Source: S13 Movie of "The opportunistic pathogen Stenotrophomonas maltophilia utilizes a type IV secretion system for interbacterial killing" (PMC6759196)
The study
The authors ask what a T4SS of S. maltophilia, related to one in the plant pathogen Xanthomonas citri, does in encounters with other bacteria. They search for proteins it may secrete and test one candidate of unknown function, Smlt3024, and its putative immunity protein, Smlt3025.

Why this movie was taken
To examine Smlt3024 on its own in mixed cultures. X. citri Δ8Δ2609-GFP (green) keeps an intact T4SS but lacks nine of its own effector genes; here it carries a plasmid (pBRA) encoding Smlt3025 (residues 45-333) and Smlt3024. The E. coli cells (not fluorescent, dark in phase contrast) carry the empty plasmid pEXT22, so they have no Smlt3025. Some E. coli touch X. citri at time zero and others do not. Single panel, phase contrast merged with GFP, on an agar pad at 28°C. One frame every 20 min, 15 frames, clock in hours:minutes from 00:00 to 04:40. Scale bar 2 µm.

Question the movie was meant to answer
How do E. coli cells grow and divide over time, and does this differ between cells that are or are not in contact with X. citri at the start?

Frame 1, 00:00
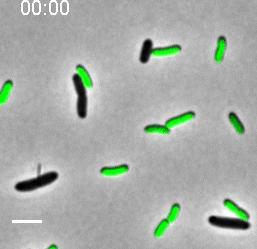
Two bacterial species share an agar surface, and the T4SS can act only where their envelopes meet. X. citri, marked by cytoplasmic GFP, is the potential attacker: in related Xanthomonas, the T4SS spans both membranes and passes effectors into a touching Gram-negative neighbour, while immunity proteins protect the producer, in X. citri mainly from its own effectors (PMC10933484). This strain has the machine but lacks nine of its own effectors, and without the plasmid it does not kill E. coli (PMC10933484), so the plasmid-borne Smlt3024 is the main cargo under test, with Smlt3025 as its putative antidote. The E. coli carry no Smlt3025. If Smlt3024 is delivered and toxic, touched E. coli should slow, stop dividing or lyse, while untouched ones keep doubling; which of these it causes is the open question.

At the start all four E. coli are phase-dark and smooth-edged, so their envelopes are intact and they retain dense cytoplasm. Three touch X. citri: a short, probably newborn cell met on its flank by an X. citri pole, a long one narrowed at mid-cell, apparently close to division, with X. citri alongside one half, and a third touched near its end. The fourth, about 3 µm long, touches no X. citri and serves as the internal control. These different cell-cycle stages matter, because the constricted cell may finish a division already under way.

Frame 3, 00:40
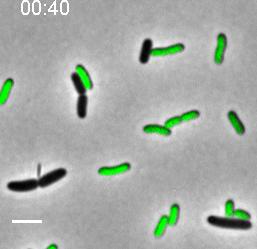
The untouched E. coli keeps growing while the touched cells have almost stopped elongating, the first sign that contact matters. The free cell divides by 00:20, and its daughters together reach about 4.2 µm from about 3.1 µm, roughly a third more in 40 min. The flank-contacted short cell and the constricted cell gain only a few percent, and the third perhaps 6%. The constricted cell still splits at its septum, so it completes a division already under way with little new growth.

All touched E. coli remain phase-dark, so their envelopes have not visibly failed. This favours Smlt3024 slowing growth over rapid lysis, probably after delivery through the T4SS, though delivery itself is not visible and there is only one untouched cell for comparison. Contact before time zero could explain the early slowdown.

X. citri elongates and divides, so the pad supports growth. The X. citri beside the third E. coli splits, and both daughters now touch that target.

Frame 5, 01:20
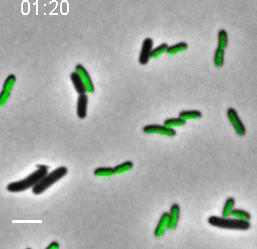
The gap between untouched and touched E. coli widens: the free daughters slide side by side as they elongate, from about 4.2 to 5.7 µm combined (roughly 35%), the same pace as before, so their envelope synthesis remains active. The flank-touched short cell creeps forward by about 6%, while the recently divided pair gains almost nothing. The third, now touched by two X. citri, shows no further elongation; its outline looks slightly smaller, but its contrast is weaker at this moment, so focus explains that better than a loss of turgor. All stay phase-dark and rod-shaped, so the effect still looks like slowed or stalled growth without lysis.

In the stalled pair, X. citri lies mainly against one daughter, yet both are arrested. The mother may have received Smlt3024 before septation finished and passed it to both halves, but brief contact at the junction could also explain this.

X. citri next to the short E. coli divides, as do other X. citri, so nutrients are not limiting. GFP dims broadly while X. citri keeps growing, so the dimming does not indicate cell death.

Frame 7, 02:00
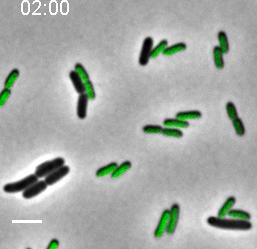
The untouched E. coli lineage completes a second division round while none of the touched cells divides. The two free daughters elongate through 01:40 and both split at mid-cell by 02:00, giving four cells with a combined length of about 8 µm, up from 5.7 µm (roughly 40%). Their envelope synthesis and septation therefore remain coordinated, with about 80-100 min between division rounds.

The touched cells differ among themselves. The flank-touched short cell lengthens by about 10%, its fastest growth so far, each cell of the stalled pair gains some 5%, near the measurement limit, and the third E. coli is no longer than at 00:40. None constricts. All touched cells remain phase-dark rods: they neither lyse nor form filaments, as would be expected if only division were blocked. Smlt3024 therefore probably restrains growth itself, though its molecular target remains unknown.

The X. citri beside the pair constricts as it elongates, and its pole now reaches the second daughter, which had already stalled. Other X. citri also divide, so its own growth continues alongside that of the free E. coli.

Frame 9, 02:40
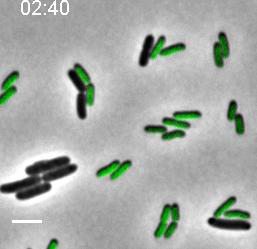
The untouched E. coli keep a steady growth rate while the touched cells at most creep, so contact still separates the two groups. The four free cells lengthen from about 8 to nearly 11 µm combined (roughly 35%) without dividing. That fits their place in the cycle, only 40 min after the last round, and they slide past one another as they grow.

The flank-touched short E. coli gains about 12%, again a little faster than before, and a shallow waist now appears at its middle, so it is probably starting to septate at only about 2.1 µm. Each cell of the pair gains some 5-8%, near the measurement limit. The third, with two X. citri against it, stays unchanged. Growth therefore looks strongly slowed rather than fully arrested in some targets, perhaps because they received less Smlt3024, though dose is not visible. None completes a division, bulges or loses phase density, so lysis remains unsupported.

The X. citri beside the pair finishes dividing by 02:20, leaving one daughter against each E. coli. Two other X. citri lying side by side become four, so the attackers still proliferate.

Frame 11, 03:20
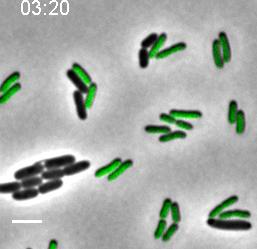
The untouched E. coli complete a third division round, while one touched cell now divides for the first time. Septa appear in at least three of the four free cells by 03:00, and eight daughters are present by 03:20, with visible length rising from about 11 to at least 13.5 µm. The round again takes 60-80 min.

The flank-touched short E. coli, already narrowing at 02:40, is deeply constricted by 03:00 and splits by 03:20 into two daughters of only about 1.2-1.3 µm, roughly 200 min after the start. Its combined length rises by about 20%, still below the free lineage's usual third but more than in any earlier interval. Its division machinery therefore still works, supporting slowed growth over a specific division block. Its earlier creeping growth probably let it finish a much-delayed cycle.

The stalled pair gains perhaps 10% per cell without dividing, also its fastest growth so far, and the third E. coli remains unchanged. None shows lysis. This spread could reflect differing Smlt3024 doses or starting cell-cycle stages.

One X. citri in the central group divides. Another X. citri pair now lies very near the expanding E. coli colony, but a gap remains, so those E. coli are still valid controls.

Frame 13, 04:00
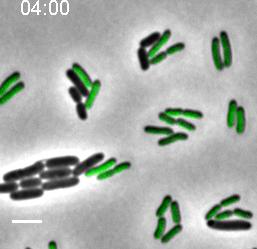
A second touched E. coli now completes a much-delayed cycle: one cell of the stalled pair constricts by 03:40 and splits by 04:00, about 200 min after its own birth, into daughters only 1.0-1.2 µm long. Like the earlier delayed division, this shows that septation can proceed after little new growth, which weakens a specific division block. Its undivided sister lengthens by about 13%, still lying along its X. citri, so this lineage is slowly speeding up rather than stalled. The small daughters of the flank-touched cell gain roughly 20%. Only the third E. coli remains unchanged. All stay phase-dark, so growth restraint without lysis still fits best.

The untouched lineage elongates by roughly 25-30% without completing a division, as expected soon after its third round, although one daughter inside the colony stays at about 1.3 µm. At 04:00, however, one of its cells first meets the neighbouring X. citri, after the gap narrowed from both sides. It is no longer a clean control, though its earlier growth still is.

X. citri divides beside the third E. coli and elsewhere, so attackers remain healthy.

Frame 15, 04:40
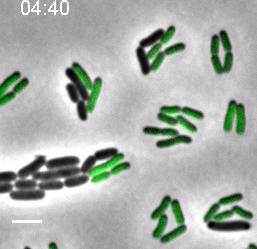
The effect of contact remains uneven: two touched E. coli lineages are slowly regaining growth while the third cell stays arrested. The flank-touched cell's two daughters lengthen from about 1.6 to 1.9 µm each (roughly 20%), though X. citri still touches them; this is faster than their mother's early creep but below the free lineage's early pace of about a third per 40 min. The once-stalled pair's lineage gains about 12-15%, in the undivided sister and in both short daughters alike. Partial Smlt3024 dosing, dilution or repair could explain this, but none is visible. The third E. coli has neither lengthened nor divided. All remain phase-dark, so this looks like variable growth restraint without lysis.

The formerly free lineage begins a fourth division round: at least two cells split by 04:20, and the newly touched cell divides by 04:40 after lengthening by roughly a quarter. Its late contact has not visibly slowed it, but its cycle was already advanced and 40 min is short. Growth in this colony has also become uneven: the short interior daughter and two other cells do not lengthen over these 40 min, although none touches X. citri, so crowding or local depletion may now restrain some cells.

X. citri keeps dividing. The early difference therefore supports contact-dependent inhibition, but one free founder and no T4SS-deficient attacker here leave the cause unproven by this movie alone.

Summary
A T4SS acts only across touching envelopes, so X. citri should be able to deliver Smlt3024 only to adjacent E. coli. Delivery was not visible, but growth differed by contact from the start. The untouched E. coli lengthened by about a third every 40 min, divided by 00:20, reached four cells by 02:00 and eight by 03:20, and showed at least twelve by 04:40, with some leaving the field.

The three touched cells hardly lengthened over the first 80 min. One, already constricted, finished dividing early; one of its daughters divided again only by 04:00, and between 01:20 and 04:40 that pair's lineage lengthened by about 60%, gradually speeding up. The flank-touched cell crept from about 3% per 40 min to about 20%, and divided by 03:20. The third gained perhaps 6% early, then neither grew nor divided.

No touched cell lysed, bulged or filamented, which suggests that growth itself is restrained. A companion movie agrees: E. coli expressing pelB-Smlt3024 themselves divide slowly into short cells without obvious lysis. X. citri proliferated throughout, consistent with protection by Smlt3025, though this was not tested here.

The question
E. coli touched at the start grew and divided much more slowly than the untouched cell: one founder gave at least twelve visible cells, against two, three and one from the touched founders. The contrast is clear by 01:20 and 02:40, and strongest at 03:20, before the free lineage meets X. citri around 04:00. The 04:40 frame shows persistent but uneven inhibition without lysis.

The movie answers the descriptive question clearly for these cells, but only partly in general, because there is one untouched founder and three touched ones. Alone it cannot prove that Smlt3024 is the cause. In the companion movie where E. coli carry Smlt3025, a touched cell lengthens by about 30% per 40 min, much like an untouched neighbour, which supports Smlt3024 as the cause. An attacker lacking the T4SS or Smlt3024 is still needed.

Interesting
The number of attackers does not predict the outcome. The flank-touched lineage regains growth among four X. citri, while the third cell stays arrested. Variable delivery, dilution or repair could explain this. I am confident of the difference, but not of its cause. Many more contacts, scored with a reporter of effector delivery, would test it.

Both sisters of the constricted cell slowed, although X. citri initially lay along one half. The toxin may have spread before septation closed, or may have acted through brief contact with the other half. My confidence is moderate. Comparing targets touched before and after septum closure would separate these.

Some cells of the free lineage also stall late. One interior daughter stays at about 1.3 µm from 03:20 to 04:40, and two others stop lengthening after 04:00, none of them touching X. citri. Crowding or local nutrient depletion could do this, so late arrest is weaker evidence for the toxin than early arrest. I am fairly confident of the stall, not of its cause. E. coli colonies of the same size without X. citri would test it.

